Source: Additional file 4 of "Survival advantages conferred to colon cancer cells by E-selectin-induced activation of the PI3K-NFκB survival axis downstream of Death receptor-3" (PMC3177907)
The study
The authors examine how human colon carcinoma cells interact with E-selectin, a receptor that inflamed endothelial cells display, and what part Death receptor-3 (DR3), a TNF receptor family member on the cancer cells, plays in this and in the signalling that follows.

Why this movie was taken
It is the DR3 knockdown condition of a flow chamber assay; a companion movie shows HT29 cells given control siRNA. HT29 cells were electroporated with siRNA against human DR3, loaded with Calcein AM (green, labels live cells) and added to medium flowing over a layer of human umbilical vein endothelial cells (HUVEC) on gelatin-coated slides. The HUVEC had been treated with IL-1β (20 ng/ml, 4 h) to induce E-selectin and do not carry the Calcein label. Shear stress is 1 dyne/cm². Single panel, fluorescence microscope, ×20. Frame interval, total duration, flow direction and scale are not given; no clock or labels are printed.

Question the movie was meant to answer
How do HT29 cells treated with DR3 siRNA behave when they flow over E-selectin-expressing endothelial cells, and does DR3 matter for their adhesion?

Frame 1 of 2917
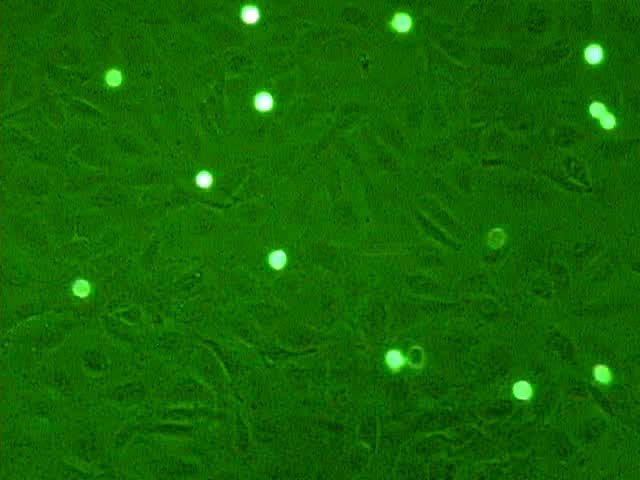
The system imitates the moment a circulating colon cancer cell meets inflamed vessel wall. IL-1β drives HUVEC to make E-selectin, typically through NF-κB, and display it on their surface. From other work, E-selectin binds sialylated, fucosylated glycans such as sialyl Lewis a/x on tumour-cell proteins and lipids. These bonds form and break fast, so a cell in flow can be caught, roll as bonds break behind it and form ahead, and sometimes stop. The experiment asks whether DR3 on HT29 is a needed partner: if it is, knockdown cells should tether less often, roll faster or let go sooner, while other ligands could still hold some.

Here the HUVEC form a near-continuous layer of flattened, partly elongated cells, seen faintly without label. About a dozen HT29 cells lie scattered over it, including one touching pair. They retain Calcein, so their esterases work and their membranes are intact; they are compact and round, with no sign of spreading. Two dim, ring-like round cells, one against a bright HT29 cell, are probably cells that lost or never took up dye, or rounded endothelial cells. The sharp outlines suggest slow or arrested cells, but one frame cannot separate held from rolling, nor show how complete the knockdown is.

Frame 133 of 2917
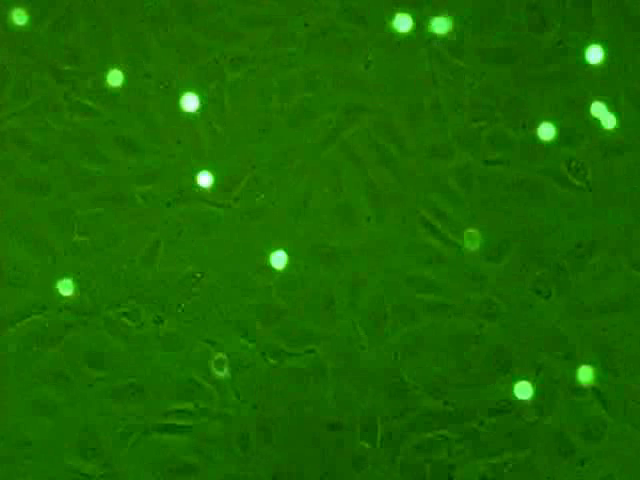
E-selectin is now visibly supporting rolling, with each HT29 cell holding differently. Seven single cells or clusters, including the touching pair, stay put, so their bonds withstand the shear. Others move downstream in one shared direction: two creep only about one diameter, another rolls steadily for nearly four, and one travels about eleven in bursts. This stop-and-go motion is expected when few, short-lived bonds share the load and ligand or E-selectin density varies, though uneven knockdown could add to it.

The cell that touched a ring-like one separates, then surges about eleven diameters in ten frames, so its bonds probably failed. It is braked again and creeps several diameters over the next thirty frames before it leaves downstream, so a released cell can be recaught. Two newcomers tether; one pauses against the pair, then rolls on. A streaked cell passes at far higher speed, evidently uncaught.

Both dim cells also move downstream, so they are probably weakly labelled HT29 cells rather than rounded endothelium. DR3 siRNA has therefore not abolished tethering or holding; whether it weakens them requires the control.

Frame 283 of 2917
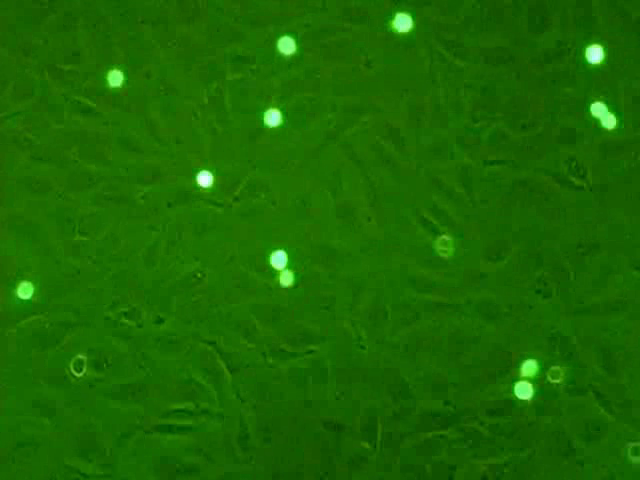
The HT29 population is sorting into two behaviours, firm holding and rolling. All seven cells or clusters that were held earlier, including the pair, are still in place, so their attachments are stable over this interval. They remain round, so spreading is not what resists the flow; many E-selectin bonds, or other adhesion molecules, probably share the load.

The rollers keep changing speed. One Calcein-bright cell alternates long runs with near pauses across much of the field, while a weakly labelled cell jumps, then slows to a creep, as if re-engaging after bonds failed. Another roller meets a held cell, passes around it and rolls on without dislodging it. Two cells leave downstream, one still moving in bursts.

Capture continues: a bright newcomer lands just upstream of a held cell and creeps against it, perhaps slowed by local disturbance of flow or cell contact. Weakly labelled cells also enter, one clearly rolling. Knockdown cells thus still tether, but how strongly DR3 loss reduces this needs the control.

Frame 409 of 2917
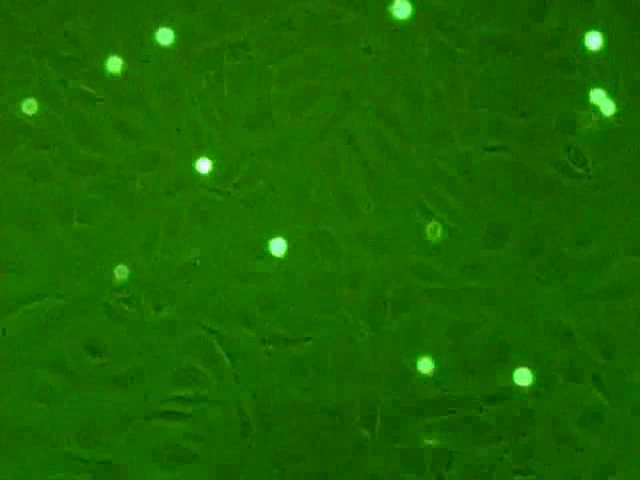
The rolling HT29 cells continue downstream, while the same seven cells or clusters hold; the held cells and the HUVEC shift together, so this is field movement, not slip. Contact with a held neighbour gives only brief restraint: two bright cells that were touching held ones roll past and separate, so their neighbours did not anchor them. Three rollers, one weakly labelled, creep and then surge, as expected when load-bearing E-selectin bonds break faster than new ones form. Three cells are lost downstream, and streaked cells pass uncaught.

One steady roller fades from bright to ring-like, losing about 40% of its Calcein signal, and a bright roller loses a similar share during its surge. Nearby held cells keep their signal, so uniform bleaching is unlikely. Dye leaking through a damaged membrane is possible, but both cells dim toward the downstream margin, where illumination may fall off. Thus some "weakly labelled" cells may have lost Calcein or be dimly lit, rather than having loaded poorly.

No new bright cell clearly settles, but the interval is too short to blame DR3 loss.

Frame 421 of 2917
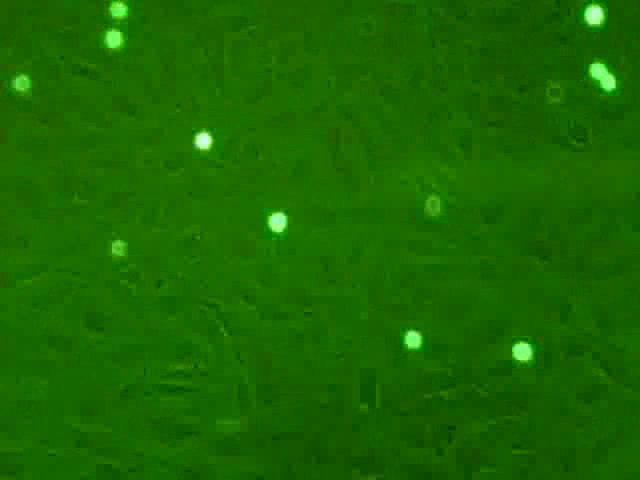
E-selectin continues to support two HT29 states side by side, lasting attachment and slow rolling. Six of the seven held cells or clusters, including the pair, keep their places on the HUVEC. The seventh leaves view only because the field shifts, so it is not a detachment. A weakly labelled cell in mid-field also stays put.

Rolling is unsynchronised, so local bond turnover probably sets each cell's pace. One bright roller surges about two diameters to draw level with a held neighbour, while another creeps less than one diameter, mostly early on. A very faint cell passes the pair and travels nearly two diameters. A faint streak appears progressively farther downstream, probably one uncaught cell.

One ring-like cell looks fuller as the endothelium blurs, so focus may contribute to the ring appearance, weakening my dye-leak suggestion. No firm adhesion visibly fails, but this short interval cannot show whether DR3 loss weakens capture.

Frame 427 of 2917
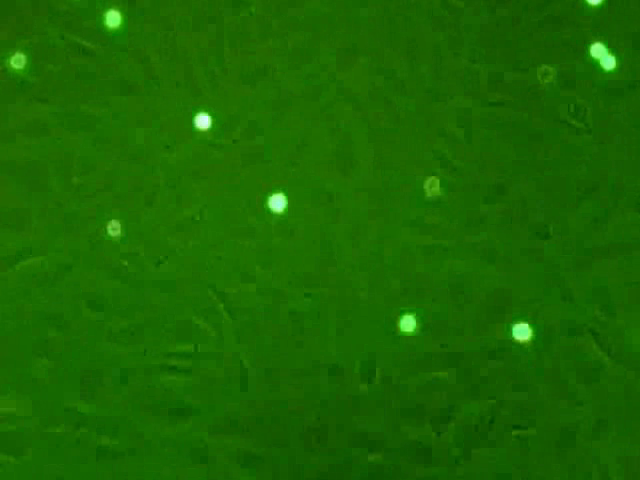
E-selectin and any supporting adhesion molecules keep the HT29 population split between held and slowly rolling cells. The six held cells or clusters, including the pair, and the weakly labelled mid-field cell move only with the HUVEC as the field shifts by about one diameter, so their attachments do not visibly slip.

Relative to that layer, one bright cell and three weakly labelled ones creep downstream by roughly a quarter to half a diameter. Such slow steps fit rolling in which bonds re-form almost as quickly as they break; none of these cells surges or is released. The bright roller lying beside its held neighbour, across the flow from it, is lost only because the field moves.

Two weakly labelled cells look more ring-like again as endothelial outlines sharpen. That quick reversal favours focus over dye leak for this change, though their low Calcein signal remains unexplained. No new capture is seen, but the interval is too brief to implicate DR3.

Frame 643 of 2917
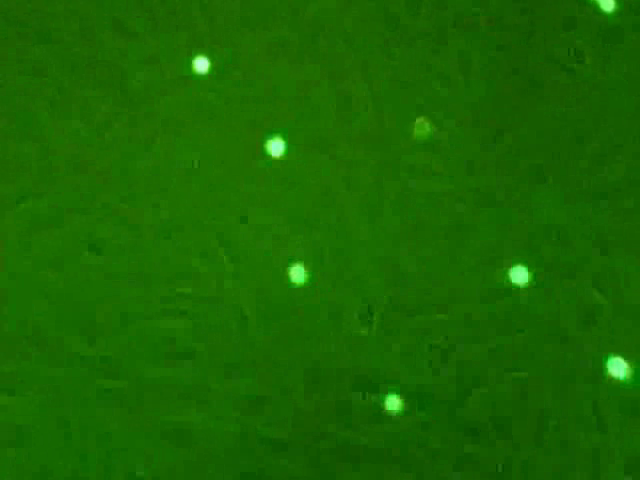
E-selectin keeps capturing DR3-siRNA cells but holds them unevenly. The held HT29 cells, including the pair, do not move against the HUVEC; the two no longer seen left view when the field shifted.

Rolling pace differs widely. One bright cell travels about six diameters at a nearly even pace, implying that bond formation and rupture stay balanced. A newcomer creeps about one diameter, then covers several more, probably as load-bearing bonds fail faster than they are replaced. Weakly labelled cells also speed up, and three leave downstream.

Another newcomer rolls in against a held cell, then is gone without dislodging it, so cell contact again failed to anchor it. Late on, a bright, slightly elongated cell or doublet enters; its capture is not yet established.

The weakly labelled mid-field cell creeps only about half a diameter over the whole interval, so very slow rolling can pass for arrest in shorter spans. DR3 loss therefore leaves tethering possible; whether it shifts the balance toward rolling needs the control.

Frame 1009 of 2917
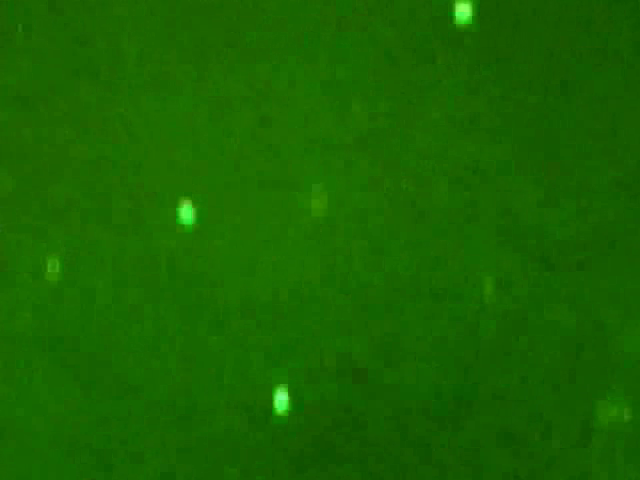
E-selectin-bearing endothelium continues to catch and hold some HT29 cells while others roll or pass, now over new stretches of the monolayer as the field travels. The fall from seven bright cells to three is therefore not evidence of detachment, and the earlier held cells and the elongated newcomer can no longer be followed.

Measured against endothelial landmarks partway through, three bright cells differ: one barely moves, one creeps about a diameter and one rolls roughly three diameters downstream. This spread again suggests that local bond number, more than shared flow, sets each cell's pace. Streaked cells pass uncaught, one close beside a slow or held cell; their unequal streaks probably reflect different speeds, from near-wall travel to free flow.

An oval ring-like cell stays fixed to the HUVEC, so some ring-like cells may be endothelial after all, qualifying my weakly labelled HT29 reading. The final uniform stretching is field-motion blur, not spreading. Any DR3 effect still needs control counts.

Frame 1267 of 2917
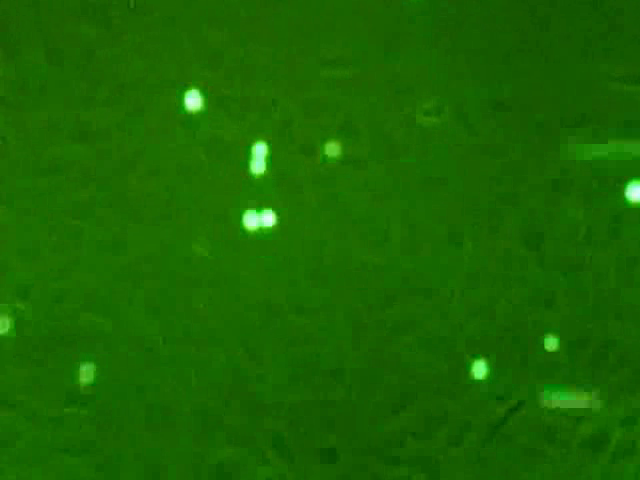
E-selectin-bearing endothelium holds or slows DR3-siRNA cells at many sites, but unevenly. As the field travels over the HUVEC, some stretches carry only a few HT29 cells, and the current one has about eight bright cells and three weaker ones. The rise from three bright cells is therefore not a burst of capture. Local E-selectin density, or how many cells each stretch has received, could explain the patchiness.

Measured against the HUVEC, several bright cells keep their place for up to about seventy frames while neighbours on the same stretch roll two to three diameters, so firm holding and rolling coexist here. Two cells that were touching come apart as one rolls ahead, so contact alone does not hold a cell. Two other touching pairs now sit close together, one aligned with the flow and the other across it; how they formed is not seen.

Other HT29 cells streak past uncaught, some smeared over about three diameters and others over six or more, so they probably travel at different heights above the wall.

The weaker cells look filled rather than ring-like, which fits graded Calcein content. DR3 loss clearly does not abolish attachment, but capture efficiency still needs the control.

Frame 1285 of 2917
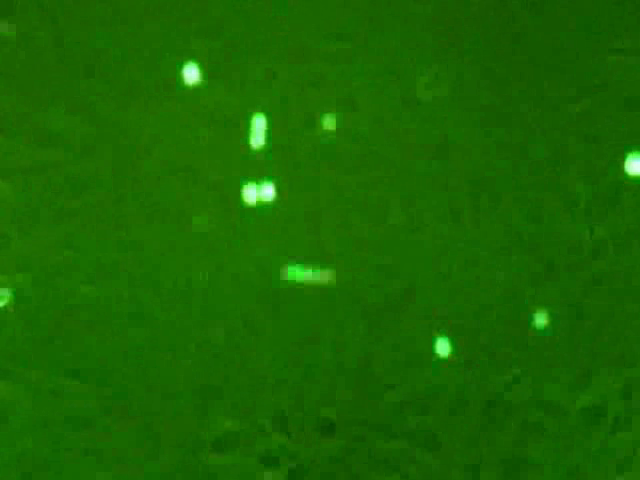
E-selectin and any supporting adhesion molecules again show both holding and braking of HT29 cells within one stretch of monolayer. Against the HUVEC, both touching pairs and three bright or partly visible cells stay put. Neither pair turns, although a rolling doublet would be expected to tumble, so these pairs are probably anchored as units.

Away from any held cell, three others roll: a bright cell advances nearly two diameters, a smaller one about half, and a weakly labelled one about three before leaving. They slow together partway through, so flow fluctuation or uneven frame timing may add to bond turnover. A streaked cell crosses about half the field, some sixteen diameters, in five frames, while the bright roller moves less than one diameter, showing how strongly transient bonds brake a cell. The streak seen at the end is a later cell, also uncaught.

Weak cells turn ring-like as the HUVEC sharpen, again favouring focus. DR3 knockdown has not abolished either behaviour.

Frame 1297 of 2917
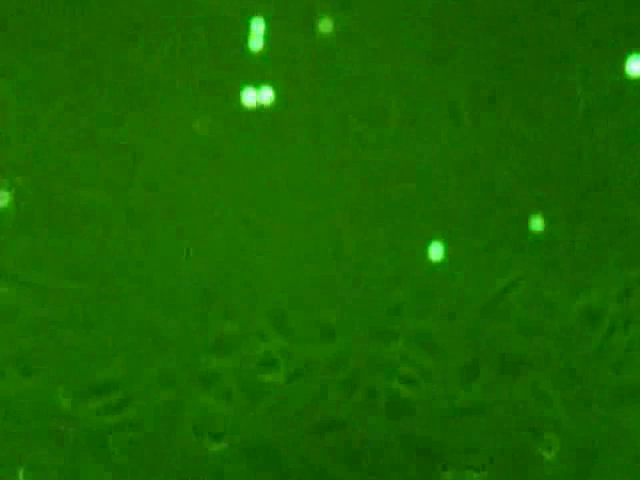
E-selectin, with any supporting adhesion molecules, now brakes the rolling HT29 cells almost to a stop while the held cells resist the same flow. Both touching pairs keep their orientation and move only with the HUVEC as the field travels, supporting anchorage of each pair as a unit. The bright single cell near the pairs also shows no clear slip before the field motion carries it out of view, so its loss is not a detachment.

Against the pairs, the bright roller creeps steadily downstream by about a third of a diameter and the smaller one by less than a fifth; the weakly labelled cell beside the pairs barely drifts. Both rollers are thus slower than before. Their shared slowing fits weaker local flow or uneven frame timing, though more bonds per cell could also contribute. The streaked cell is soon gone, probably swept on uncaught.

A ring-like cell at the field edge looks fuller although HUVEC outlines sharpen, so focus does not explain ring appearance consistently. No capture or release is seen, leaving DR3's role untested here.

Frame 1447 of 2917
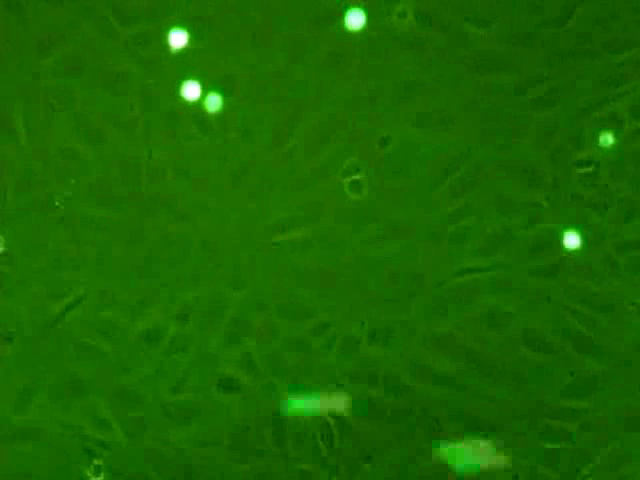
E-selectin-bearing endothelium still catches DR3-siRNA cells patchily and brakes them to different degrees. As the field travels, some stretches carry one to three bright cells, while the current one holds six, so this rise again reflects place rather than a burst of capture. Uneven E-selectin or delivery of cells could explain it.

Where HUVEC landmarks can be followed late on, one bright cell rolls nearly five diameters downstream, then leaves view with the field; over much the same span another creeps only about one. Local bond turnover probably differs between them. Cells still streak past uncaught, one close by a bright cell, and the broader, blurrier streaks are probably travelling higher above the wall.

Ring-like cells now separate by behaviour: two keep their place on the HUVEC and are probably endothelial, or firmly held unlabelled cells, whereas another drifts about one diameter downstream, as a weakly labelled HT29 cell would. Ring shape alone therefore does not identify a cell. DR3's contribution still needs control counts.

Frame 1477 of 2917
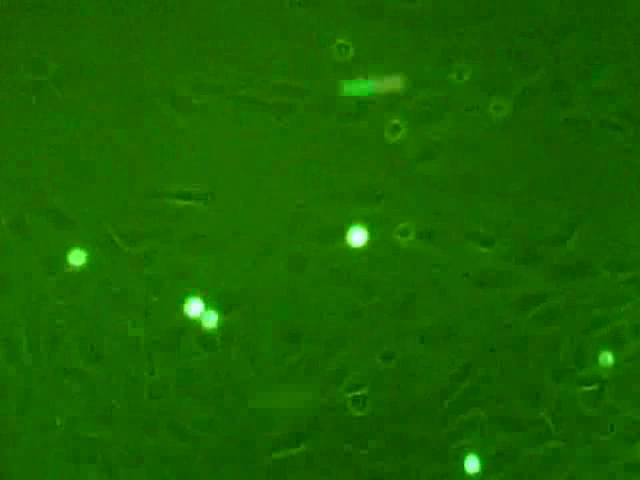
E-selectin bonds now let two HT29 rollers change pace out of step, so local bond turnover rather than shared flow probably sets their speed. Against the HUVEC, a bright cell well upstream of the others rolls about four diameters early, then brakes to a creep. The single cell farthest downstream does the reverse: it creeps, surges nearly four diameters just after the other slows, then creeps again. It looks dimmer after the surge, so a swap with a new arrival cannot be fully excluded.

Two other Calcein-labelled cells do not slip. A third holds while its near neighbour creeps about a quarter diameter against it and slows; contact may be braking it, and shows that touching pairs can form on the surface.

Most ring-like cells, including several newly in view, stay fixed to the HUVEC, favouring endothelial or firmly held unlabelled cells. Streaked cells pass uncaught. Knockdown cells can still re-engage after surging, but DR3's contribution needs the control.

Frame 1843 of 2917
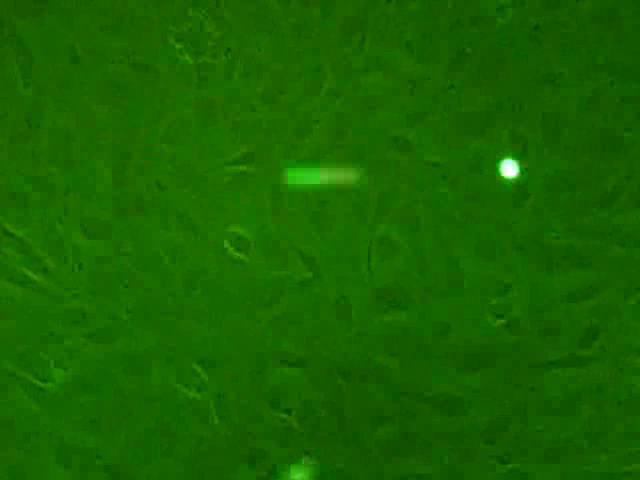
E-selectin continues to tether DR3-siRNA cells, but the monolayer stretches now in view hold few of them. As the field travels, stretches carry one to five bright HT29 cells, and the current one shows two, one cut off at the edge. The fall from six is therefore not shown to be detachment, and the partly hidden cell, brought in by field movement, is not a new capture. Sparse attachment would fit weakened capture, but uneven E-selectin or delivery of cells could equally explain it.

Early on, the small cell touching a held neighbour rolls around it to its downstream side, so contact slowed it without anchoring it. On the next stretch four bright cells barely shift on the HUVEC for fifty frames or more, while a fifth creeps about one diameter: firm or nearly firm holding persists. On a later stretch all four tracked bright cells roll between about two and three and a half diameters and none is held, so stretches differ in how well they arrest cells. The last bright cell rolls nearly three diameters downstream and stays round, so its bonds brake it without arresting it. A streaked cell passes nearly in line with it, uncaught, so proximity to a tethered cell does not ensure capture.

Two oval, ring-like cells keep their place on the HUVEC, supporting endothelial identity. DR3's contribution cannot be judged without control counts.

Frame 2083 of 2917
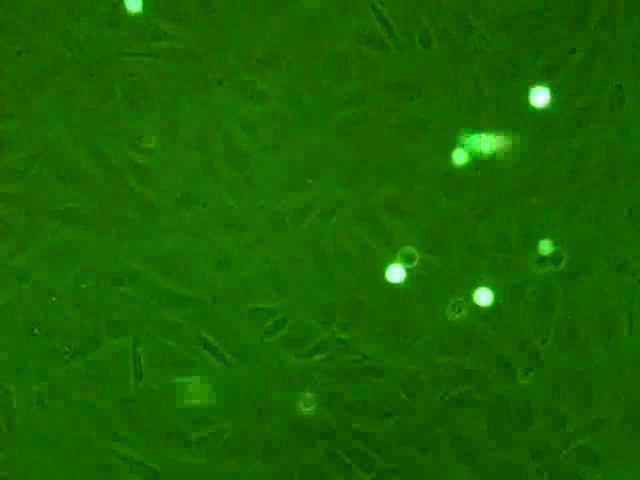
E-selectin, with any supporting adhesion molecules, again shows lasting holding and rolling on one stretch of monolayer. As the field travels across the flow, several bright HT29 cells keep their place on the HUVEC, one of them beside a ring-like cell and another beside two touching ring-like cells, while an upstream neighbour creeps about half a diameter and then rolls nearly two more.

The rollers are out of step. The bright cell seen last creeps one diameter, jumps more than three in five frames, then rolls on until the field leaves it. Another speeds up to about two diameters per twenty frames, then brakes while still about two diameters short of a creeping cell, so contact did not stop it. A third advances nearly ten diameters in uneven steps. Local bond turnover or E-selectin density fits this better than shared flow.

Most of the increased cell number comes from new territory, but one bright cell rolls in from upstream late on. A streaked cell passes beside a held one, apparently uncaught. DR3-siRNA cells can still arrest; their efficiency needs control counts.

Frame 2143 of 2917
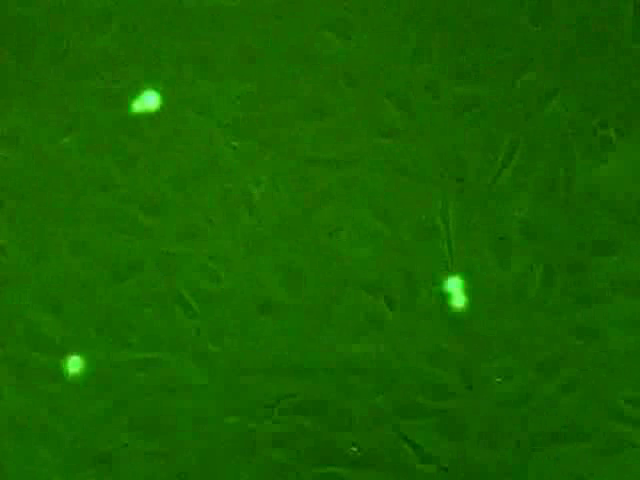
E-selectin, with any supporting adhesion molecules, holds and rolls DR3-siRNA cells on the same patch of HUVEC, which stays in view until the field changes abruptly near the end, perhaps at a break in recording. Three Calcein-bright cells do not slip, one beside a ring-like cell and another beside the two touching ring-like cells.

The rollers differ. One advances about three and a half diameters at a nearly even pace, so bond formation and rupture probably balance. Another, farther downstream than the rest, slows progressively over about two. A third accelerates, overtakes a creeping ring-like neighbour by swerving around it, then brakes beside a held cell; contact or locally disturbed flow may help, but arrest is unproven. A weakly labelled cell moves about three and a half diameters in stop-and-go steps. Several slow together near the end, so flow or frame timing may contribute alongside local bonds.

Streaked cells pass uncaught. The three bright cells or touching groups now visible occupy new territory, so the lower number is not detachment.

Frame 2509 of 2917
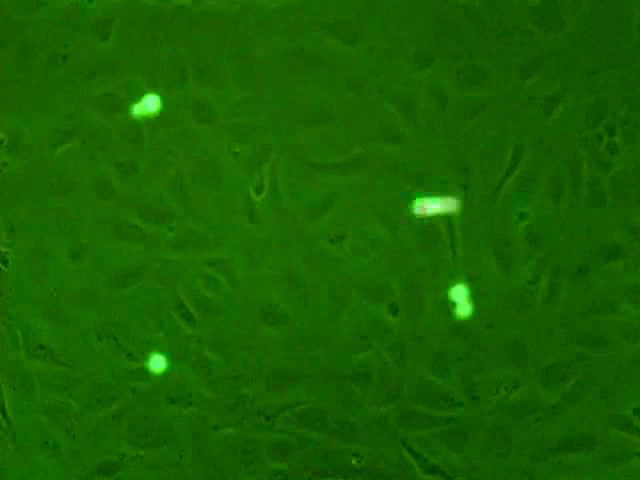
E-selectin, with any supporting adhesion molecules, now separates lasting attachment from intermittent braking, and the steady view lets both be followed. The touching pair and the bright cell with a smaller body attached stay fixed on the HUVEC. Neither turns in the flow, so each is probably anchored as a unit.

The single bright cell is not the one seen before. That cell leaves downstream early, and a newcomer then rolls past the pair about one diameter clear of it. It covers about eleven diameters in twenty-five frames, creeps less than five over the next hundred and thirty, then advances seven or eight in about forty-five. It slows on open monolayer away from any bright HT29 cell, so cell contact was not needed. Streaked cells pass during the slow phase, so flow had not stopped; local bonding, perhaps on an E-selectin-rich patch, is the likelier brake. As it slows again a faint line extends from its downstream side, perhaps a membrane strand or Calcein leaking from it.

Other streaked cells pass uncaught, two close to the pair. No newcomer arrests, but too few cells pass to blame DR3 loss without the control.

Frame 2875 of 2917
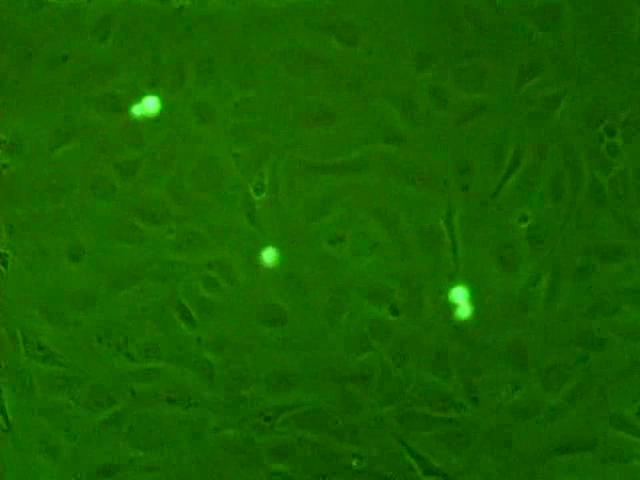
E-selectin, with any supporting adhesion molecules, keeps two HT29 groups anchored while every single cell seen is moving or passing. The pair and the bright cell with its smaller attached body neither slip against the HUVEC nor turn. They stay rounded, so prolonged holding has still not led to visible spreading.

The roller that had surged creeps about two diameters, surges nearly five more in some forty frames, creeps again and leaves downstream, so its earlier braking never became arrest. For a time only the two held groups remain attached, while streaked cells pass uncaught, showing that flow and cell supply continue.

Late on, a round, dimmer cell tethers upstream and rolls about five diameters in sixty-five frames. It then lets go, passing the pair about one diameter clear and travelling nearly twelve diameters within ten frames, about half the speed measured for an uncaught cell. It is braked again on open monolayer and creeps on, so a released cell can be recaught; arrest is unproven. Sparse new holding would fit weakened capture after DR3 knockdown, yet a locally E-selectin-poor patch could look the same without control counts.

